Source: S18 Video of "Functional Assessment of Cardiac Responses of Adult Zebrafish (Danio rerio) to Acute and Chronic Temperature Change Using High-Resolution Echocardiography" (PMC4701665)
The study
The authors use high-frequency ultrasound on anaesthetised adult zebrafish (MS-222 plus isoflurane, lying ventral side up), acclimated to 28°C (warm) or 18°C (cold), and measure heart function at both temperatures.

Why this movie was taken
It is one of a set of colour Doppler recordings covering both acclimation groups at both temperatures. This one is a cold-acclimated fish (screen label CA_ZF_2) at 18°C, longitudinal axis plane. Greyscale is tissue echo; colour, shown only inside the yellow box, is blood flow direction and speed: red is toward the transducer (ventricular inflow), blue is away (ventricular outflow). Colour bar ±48.1 mm/s; the depth scale at right runs from 4.9 to 8.9 mm. The screen reads 40 MHz; the paper describes a 30–70 MHz probe. A counter runs from 1 to 100 frames, marked 1/2X; no clock is printed, and the paper gives only a range of 20–120 frames per second.

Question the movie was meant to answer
Where, when and in which direction does blood flow through the heart of a cold-acclimated fish at 18°C?

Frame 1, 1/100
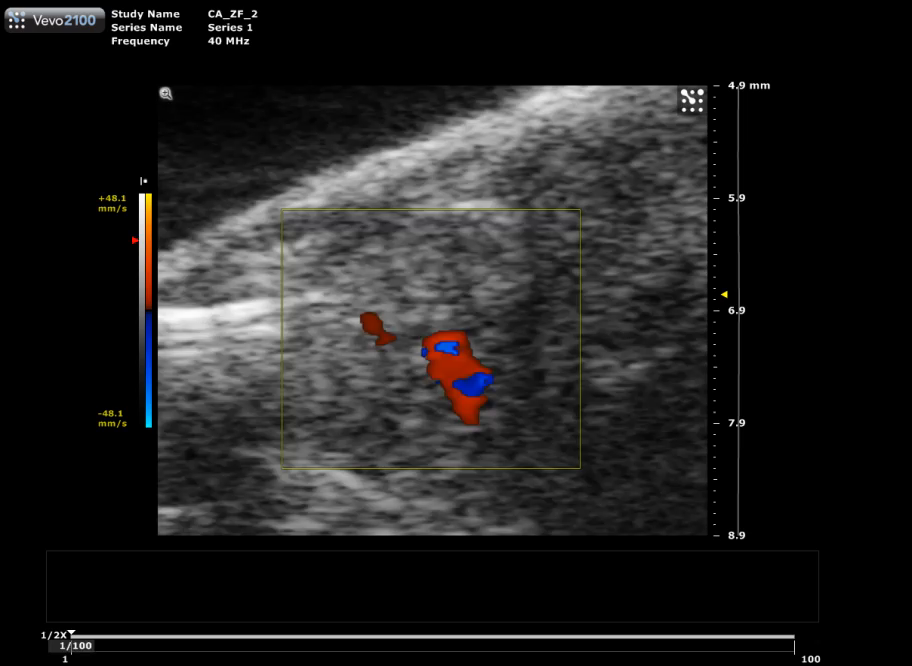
The zebrafish heart pumps in series: venous blood gathers in the sinus venosus, enters the thin-walled atrium, crosses the atrioventricular valve into the spongy, trabeculated ventricle, and leaves through the elastic bulbus arteriosus toward the gills. The atrium lies dorsal to the ventricle, so in this belly-up fish filling blood moves toward the transducer and ejected blood moves away. Cooling generally slows the pacemaker, ion channels and cross-bridge cycling; in several fishes, cold acclimation partly offsets this. The recording tests how filling and ejection are arranged in a cold-acclimated heart working at 18°C.

The ventricle is probably filling, in diastole. An oblique stream about 0.9 mm long, roughly 7.1–7.9 mm deep, runs mainly toward the transducer, as expected for atrial blood crossing the atrioventricular valve. It is slow, at most about 10 mm/s, so this is probably not the height of filling. A smaller, slower patch nearby may be blood spreading among the trabeculae. Two pockets of opposite sign lie within the stream. Flow around them is nowhere near the 48.1 mm/s limit, so wrapped fast inflow is unlikely; local eddies, or the start of a reversal at the valve, fit better. No separate outflow stream is evident, which fits a heart that is not ejecting. One frame cannot tell passive filling from atrial contraction, and the chamber walls are too indistinct to outline.

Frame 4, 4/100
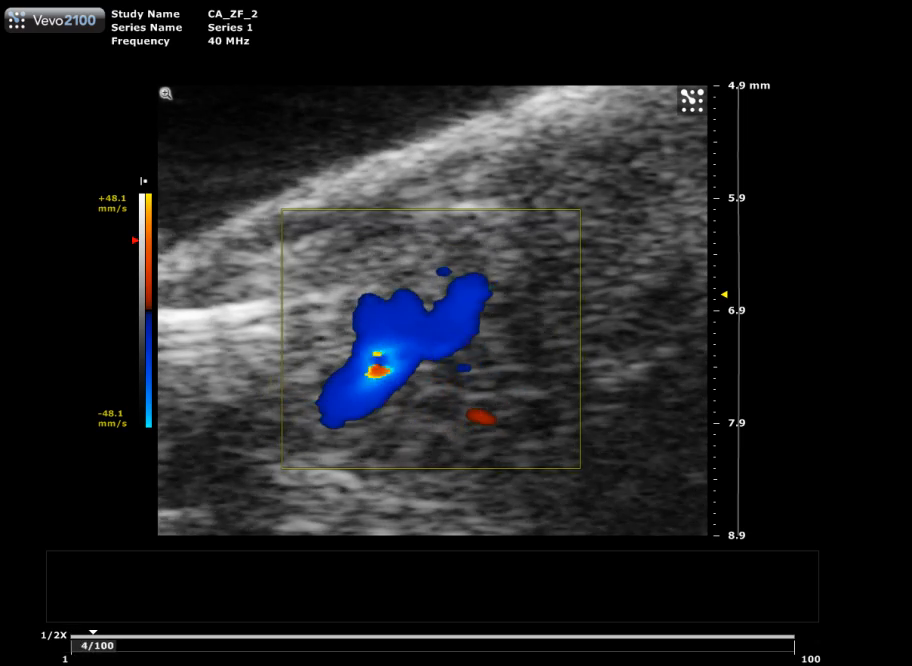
The ventricle has switched from filling to ejecting: its muscle is squeezing blood out of the trabecular spaces toward the bulbus arteriosus. Flow first turned away from the transducer along the inflow path, then appeared as separate limbs within the ventricle, and now joins into one stream about 2 mm long, leaving by a different route from the inflow. The stream probably gathers from several intertrabecular spaces and speeds up where it narrows toward the outlet valve. Its fastest core, ringed by near-maximum velocities, wraps to the opposite sign, so blood there exceeds 48.1 mm/s rather than reversing.

The early reversal on the inflow path is probably brief backflow, or leaflet motion, as the atrioventricular valve closed: it stayed below about 25 mm/s and followed inflow of at most about 10 mm/s, so wrapped fast inflow is unlikely. Inflow has nearly vanished; a small deep patch still moving toward the transducer could be blood in the atrium. The first frame therefore probably caught the end of filling. At 20–120 frames per second, this switch took roughly 25–150 ms.

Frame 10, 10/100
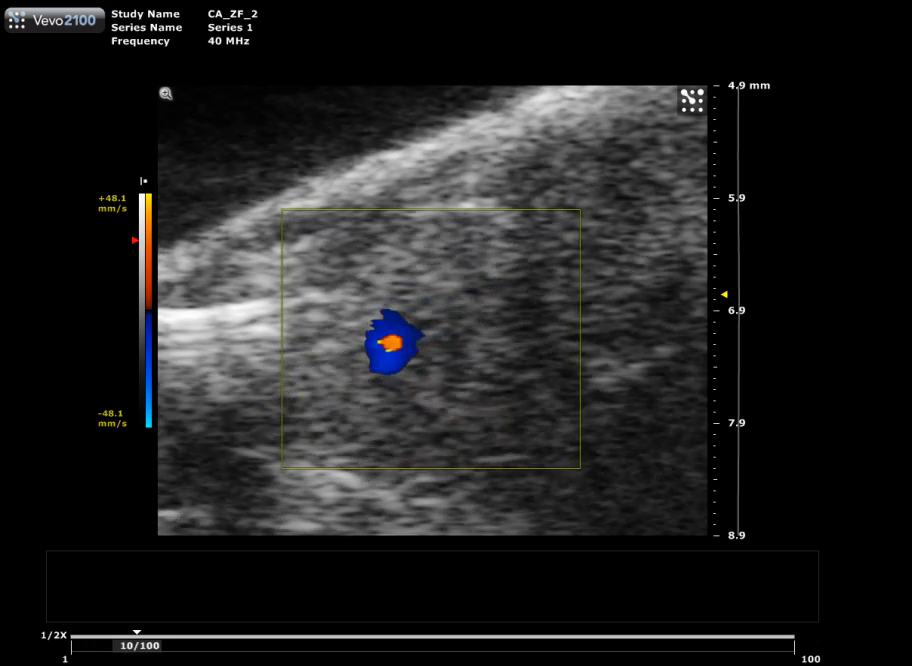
The ventricle has passed peak ejection and is reaching the end of systole. The outflow stream first lengthened, drawing from deeper in its ventricular limbs and reaching farther along the outlet side, probably into the bulbus arteriosus. After a brief plateau it shrank quickly: the limbs broke up as the trabecular spaces ran down, the far end retreated, and the fast core slowed below 48.1 mm/s. The muscle is probably relaxing, so the pressure driving blood into the bulbus is fading. No inflow has appeared, so the ventricle may be nearing the short pause when both valves are shut.

The last flow lies at the stream's former fastest point, about 7.2 mm deep, which supports a narrow outlet there. Its opposite-sign core returned after the stream had slowed and now lacks a near-maximum rim, so wrapped velocity is less certain; brief backflow or closing valve leaflets are possible. This interval lasted roughly 50–300 ms.

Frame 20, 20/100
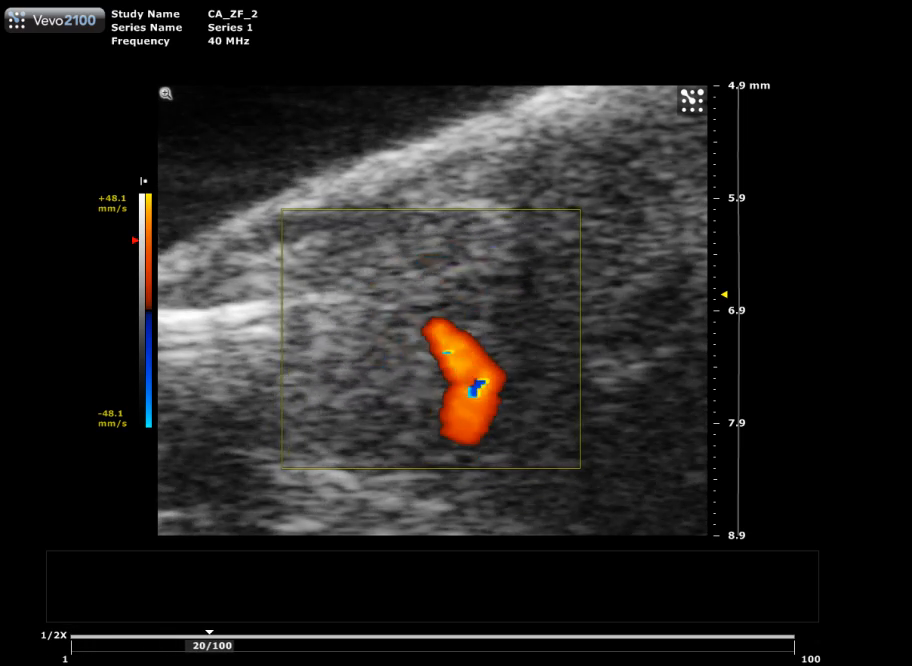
The atrium is now driving blood into the relaxed ventricle, after a pause in which neither inflow nor outflow was detectable. As the last ejection flow died away, one small patch near 6.9 mm, just ventral to the outlet, moved slowly toward the transducer for two frames, at about 2–5 mm/s. Recoil of the relaxing ventricular muscle, or blood shifting among the trabeculae, could drive it; slight backflow from the bulbus is also possible. Almost nothing then moved fast enough to register for about seven frames, roughly 60–350 ms. That is nearly as long as ejection, so the pause probably included more than the brief relaxation with both valves shut. The ventricle may also have rested or filled passively, too slowly to detect.

Inflow then rose from nothing within one frame to a stream some 1.2 mm long, 7.0–8.1 mm deep, on the atrioventricular side of the former outflow route. Such a late, abrupt onset favours atrial contraction over passive filling; in other zebrafish recordings the atrial wave also dominates filling, with an early-to-atrial ratio as low as 0.06 in adults (PMC5278526). Small opposite-sign pockets rimmed by near-maximum velocities fit inflow exceeding 48.1 mm/s.

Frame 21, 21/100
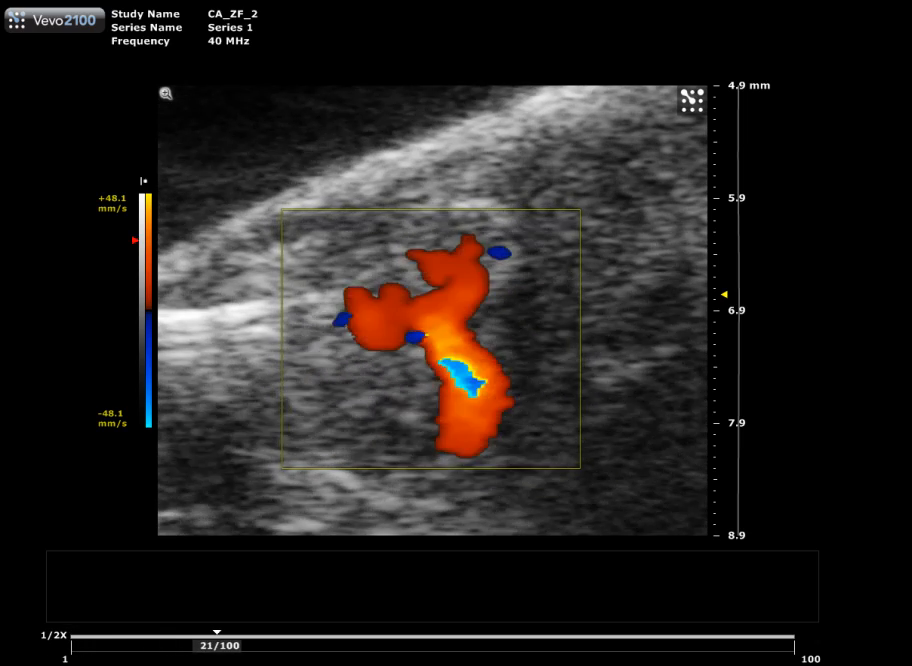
Atrial contraction is strengthening, and the ventricle is filling deeply. Within one frame (roughly 8-50 ms) the inflow stream has lengthened from about 1.2 to 2 mm, almost entirely on its ventricular side, and now divides near 6.9 mm deep into two lobed limbs. These are probably intertrabecular spaces receiving blood together. The limbs move more slowly than the trunk, as expected when one stream spreads into a larger total cross-section. Blood already in the ventricle may also be set moving, so the advancing edge need not be newly arrived blood.

The small fast pockets have given way to one continuous core at about 7.3-7.7 mm, with a near-maximum rim; this makes wrapped inflow above 48.1 mm/s the best reading. The core probably marks the atrioventricular opening, with atrial blood still feeding it from deeper. Three small patches moving slowly away from the transducer beside the limbs lack that rim, so they may be eddies, blood turning around trabeculae, or wall motion, rather than ejection.

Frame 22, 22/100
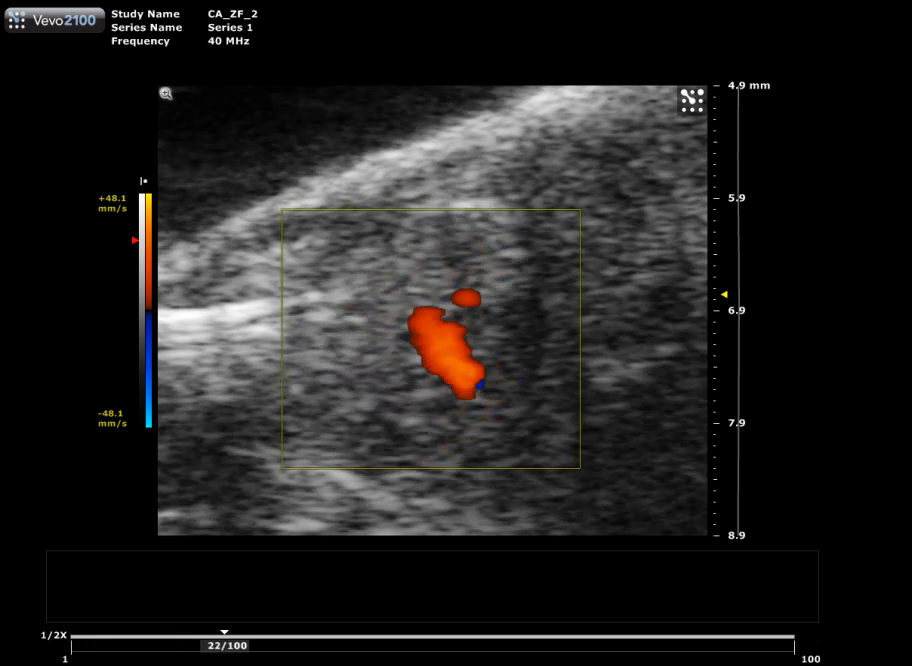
Filling has passed its peak and is collapsing, probably because the atrium is nearly emptied and the pressure gap across the atrioventricular valve is closing. Within one frame (roughly 8-50 ms) the inflow stream has shrunk from about 2 to 0.9 mm, at both ends. Blood on the atrial side, deeper than 7.7 mm, no longer moves detectably, and the ventricular limbs have vanished except for one slow patch near 6.8 mm. In such narrow channels viscosity probably stops blood quickly once the push fades, so it can be full yet appear empty.

The remaining flow still runs toward the transducer through the presumed valve opening, where it stays fastest, so the valve is probably still open. The wrapped core has gone, consistent with a fall below 48.1 mm/s. No outflow has appeared, so early ventricular contraction may be helping to end filling, but ejection is not yet visible. Inflow here still reaches about 30 mm/s, against about 10 mm/s in frame 1, so frame 1 lies slightly later in the cycle and the beat is probably a little over 21 frames.

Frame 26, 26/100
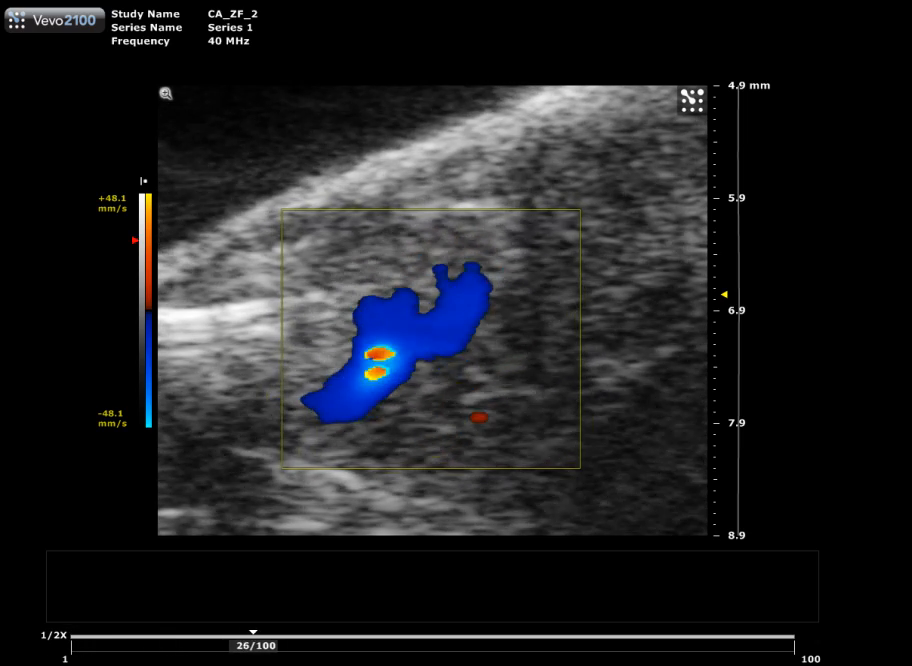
The ventricle has begun its second contraction, closing the atrioventricular valve and ejecting into the bulbus arteriosus. Inflow first slowed, then blood along that path turned weakly away from the transducer. Because it slowed before changing sign and lacks a near-maximum rim, wrapping is unlikely: this is probably brief backflow, or leaflets moving toward the atrium, before the valve sealed. Ventricular limbs then lit up, one still joined to the inflow path, while the fastest blood appeared near the outlet. One frame later that path fell silent and both limbs fed a single outflow stream about 2 mm long, its core at 7.3–7.5 mm wrapping above 48.1 mm/s. A small, slow patch near 7.85 mm now moves toward the transducer, close to where one lay in frame 4, so this deep motion may belong to early ejection.

The limbs roughly retrace those filled by the atrium, supporting shared intertrabecular spaces. Flow patterns matching frame 4 put the beat at about 22 frames, about 180–1,100 ms. The longer end is likelier, because adult zebrafish hearts beat about 80 times a minute at 22°C (PMC7219707) and this fish is colder. Frame 1's opposite-sign pockets may mark this same reversal.

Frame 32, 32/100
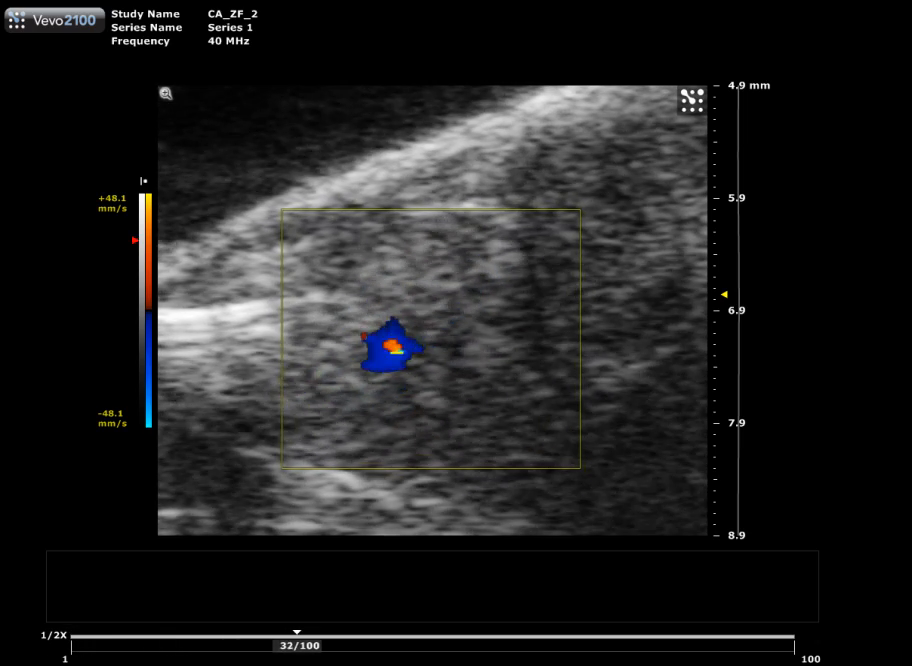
The ventricle has completed its second main ejection and is reaching the end of systole, now probably relaxing. Blood moved on toward the bulbus for about three frames, with outflow reaching the edge of the sampled area, so the earlier 2 mm understates its path. Over the next three frames (roughly 25–150 ms) ejection collapsed: the bulbus-side flow retreated, the farther ventricular limb thinned at its neck and vanished, and the nearer limb shrank toward the outlet. The fading push probably falls first below detection in the wide or distant channels and lasts longest at the narrow outlet.

The fastest blood ended near 7.2 mm, slightly nearer the ventricle than at peak, perhaps because the outlet moved as the ventricle shortened. The core slowed below 48.1 mm/s, then opposite-sign signal reappeared there. Frame 10 showed the same sequence, making a recurring event such as brief backflow or leaflet closure more plausible than noise, and supporting a regular 22-frame beat. No filling is visible yet.

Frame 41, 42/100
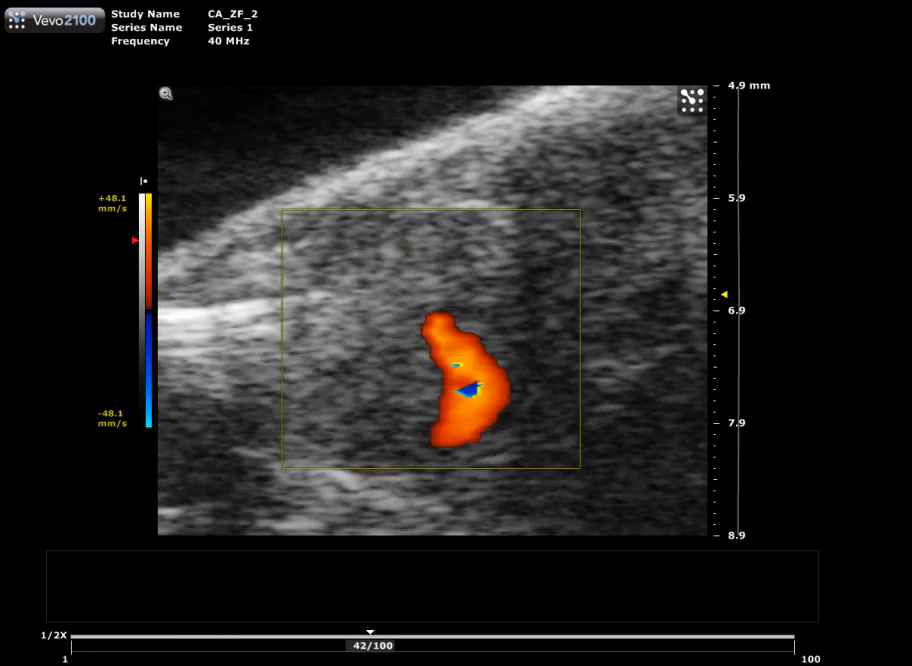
The atrium has started filling the ventricle again after a diastolic pause, and the heart has repeated its cycle. As ejection ended, one small patch near 6.9 mm, just ventral to the last outflow, moved slowly toward the transducer, as one did after the first ejection. Its return makes noise less likely. It moves at only about 3–5 mm/s and lacks a near-maximum rim, so wrapping is unlikely; brief backflow before the outlet valve sealed, or muscle recoiling as it relaxed, is more plausible. Detectable flow then ceased for about eight frames (roughly 65–400 ms).

Atrial blood now forms a curved stream about 1.2 mm deep from end to end (6.9–8.1 mm), bending toward the ventricular limbs. Its small core near 7.6 mm, partly rimmed by near-maximum velocity, is probably just exceeding 48.1 mm/s at the atrioventricular opening. The match with frame 20 strongly supports a 22-frame beat. Two successive pauses without a detectable early inflow wave favour filling mainly by late atrial contraction, although slow or cross-beam passive filling could still be missed.

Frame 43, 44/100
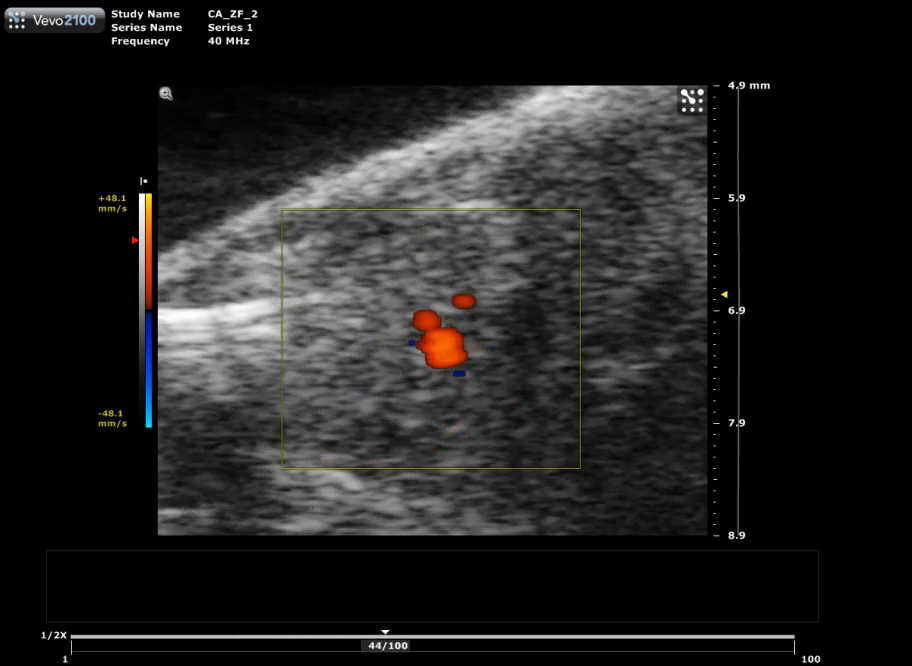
The atrium has delivered its main filling surge and the ventricle is now at the end of filling, all within two frames (roughly 17–100 ms). Inflow first lengthened to about 2 mm (6.2–8.2 mm deep), mostly by spreading into two slower lobed ventricular limbs. Its core at 7.3–7.7 mm grew with a near-maximum rim, so blood there again probably exceeded 48.1 mm/s. The limbs' return to the same places supports fixed intertrabecular spaces rather than chance eddies.

One frame later, the atrial side and former core are silent. Only slowing blood at about 6.9–7.4 mm and a small patch nearer the ventral side still move toward the transducer. This is probably residual motion inside the ventricle as the atrial push ends, and the valve may be starting to close. Two tiny slow patches of opposite sign could be eddies, leaflets or noise; ejection is not visible.

The collapse has gone further than in frame 22, so the beat may be slightly under 22 frames.

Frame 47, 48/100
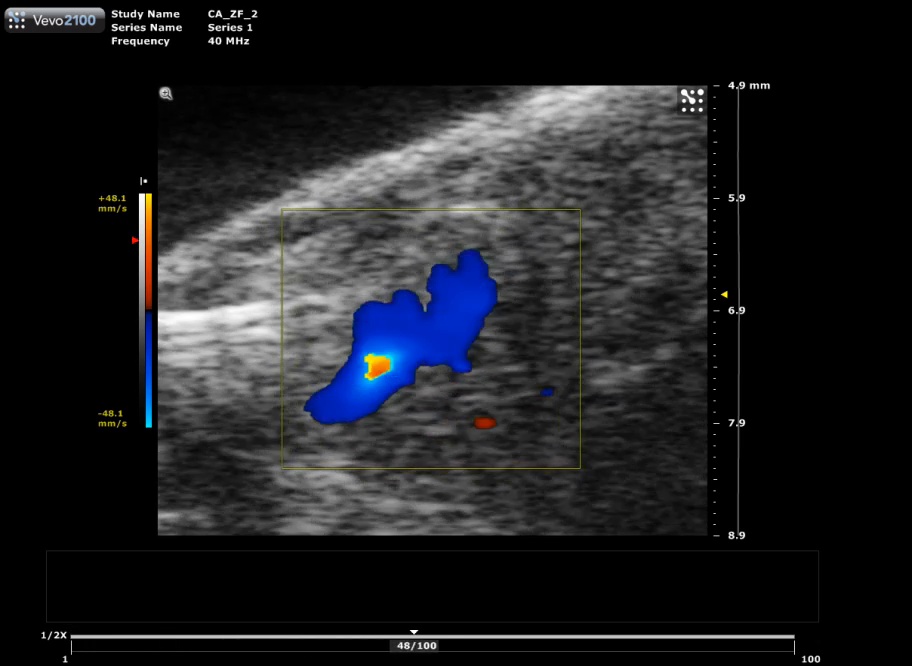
The ventricle has begun its third recorded contraction and is ejecting into the bulbus arteriosus. Inflow shrank and slowed, then within one frame (roughly 8-50 ms) blood on that path turned weakly away from the transducer while a separate patch appeared in the nearer ventricular limb. Repeating this slow-then-reverse order supports brief backflow or leaflet motion as the atrioventricular valve closes.

One frame later both limbs were moving together, with the fastest blood at their deep ends. They now feed a single stream about 2.1 mm long, narrowing to a core at 7.3-7.5 mm that wraps above 48.1 mm/s. A short spur persists on the former inflow path, so the valve may still be sealing.

A small, slow patch near 7.9 mm now moves toward the transducer after silence there, as one did early in the two previous ejections. It is therefore probably not leftover inflow or noise; atrial refilling or wall motion tied to ventricular contraction is possible. The match with frame 26 keeps the beat near 22 frames.

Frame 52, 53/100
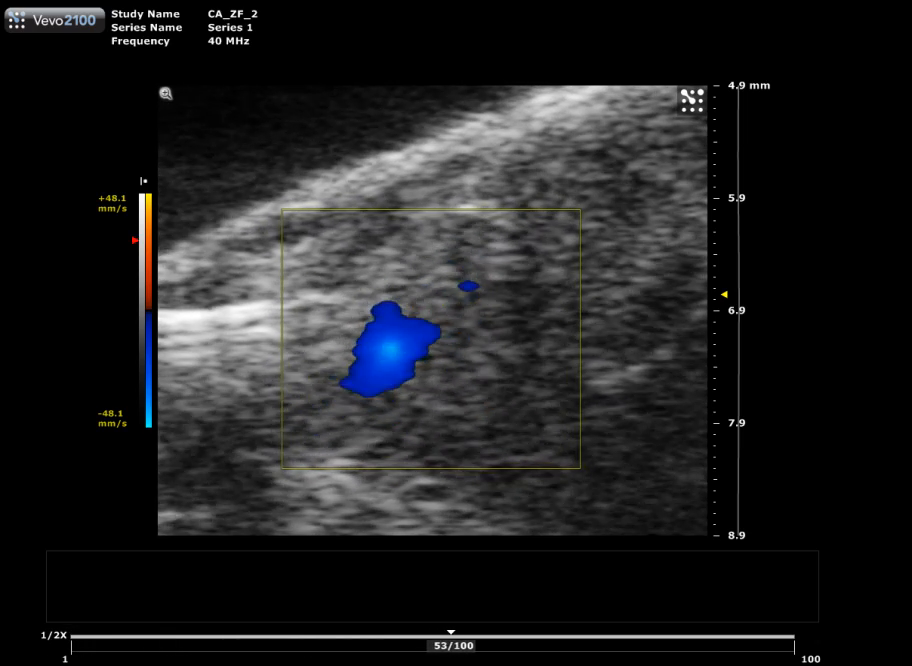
The ventricle has carried its third ejection past its peak, and outflow is now collapsing as systole nears its end. Blood first reached farther into the presumed bulbus, touching the edge of the sampled area for two frames, while the spur on the inflow path disappeared. This suggests that the atrioventricular valve had sealed. The deep patch moving toward the transducer also vanished within one frame, weakening the idea of sustained atrial refilling.

The bulbus-side flow and farther limb then shrank gradually, while the outlet core stayed above 48.1 mm/s. In the last frame (roughly 8–50 ms) the core slowed below that limit and the stream halved to about 1 mm, leaving one isolated patch in the farther limb. The ventricular push is probably fading as stored blood runs down and muscle relaxes. The fastest point shifted stepwise by about 0.2 mm toward the ventricle, supporting outlet movement during shortening, although a changing flow profile could contribute.

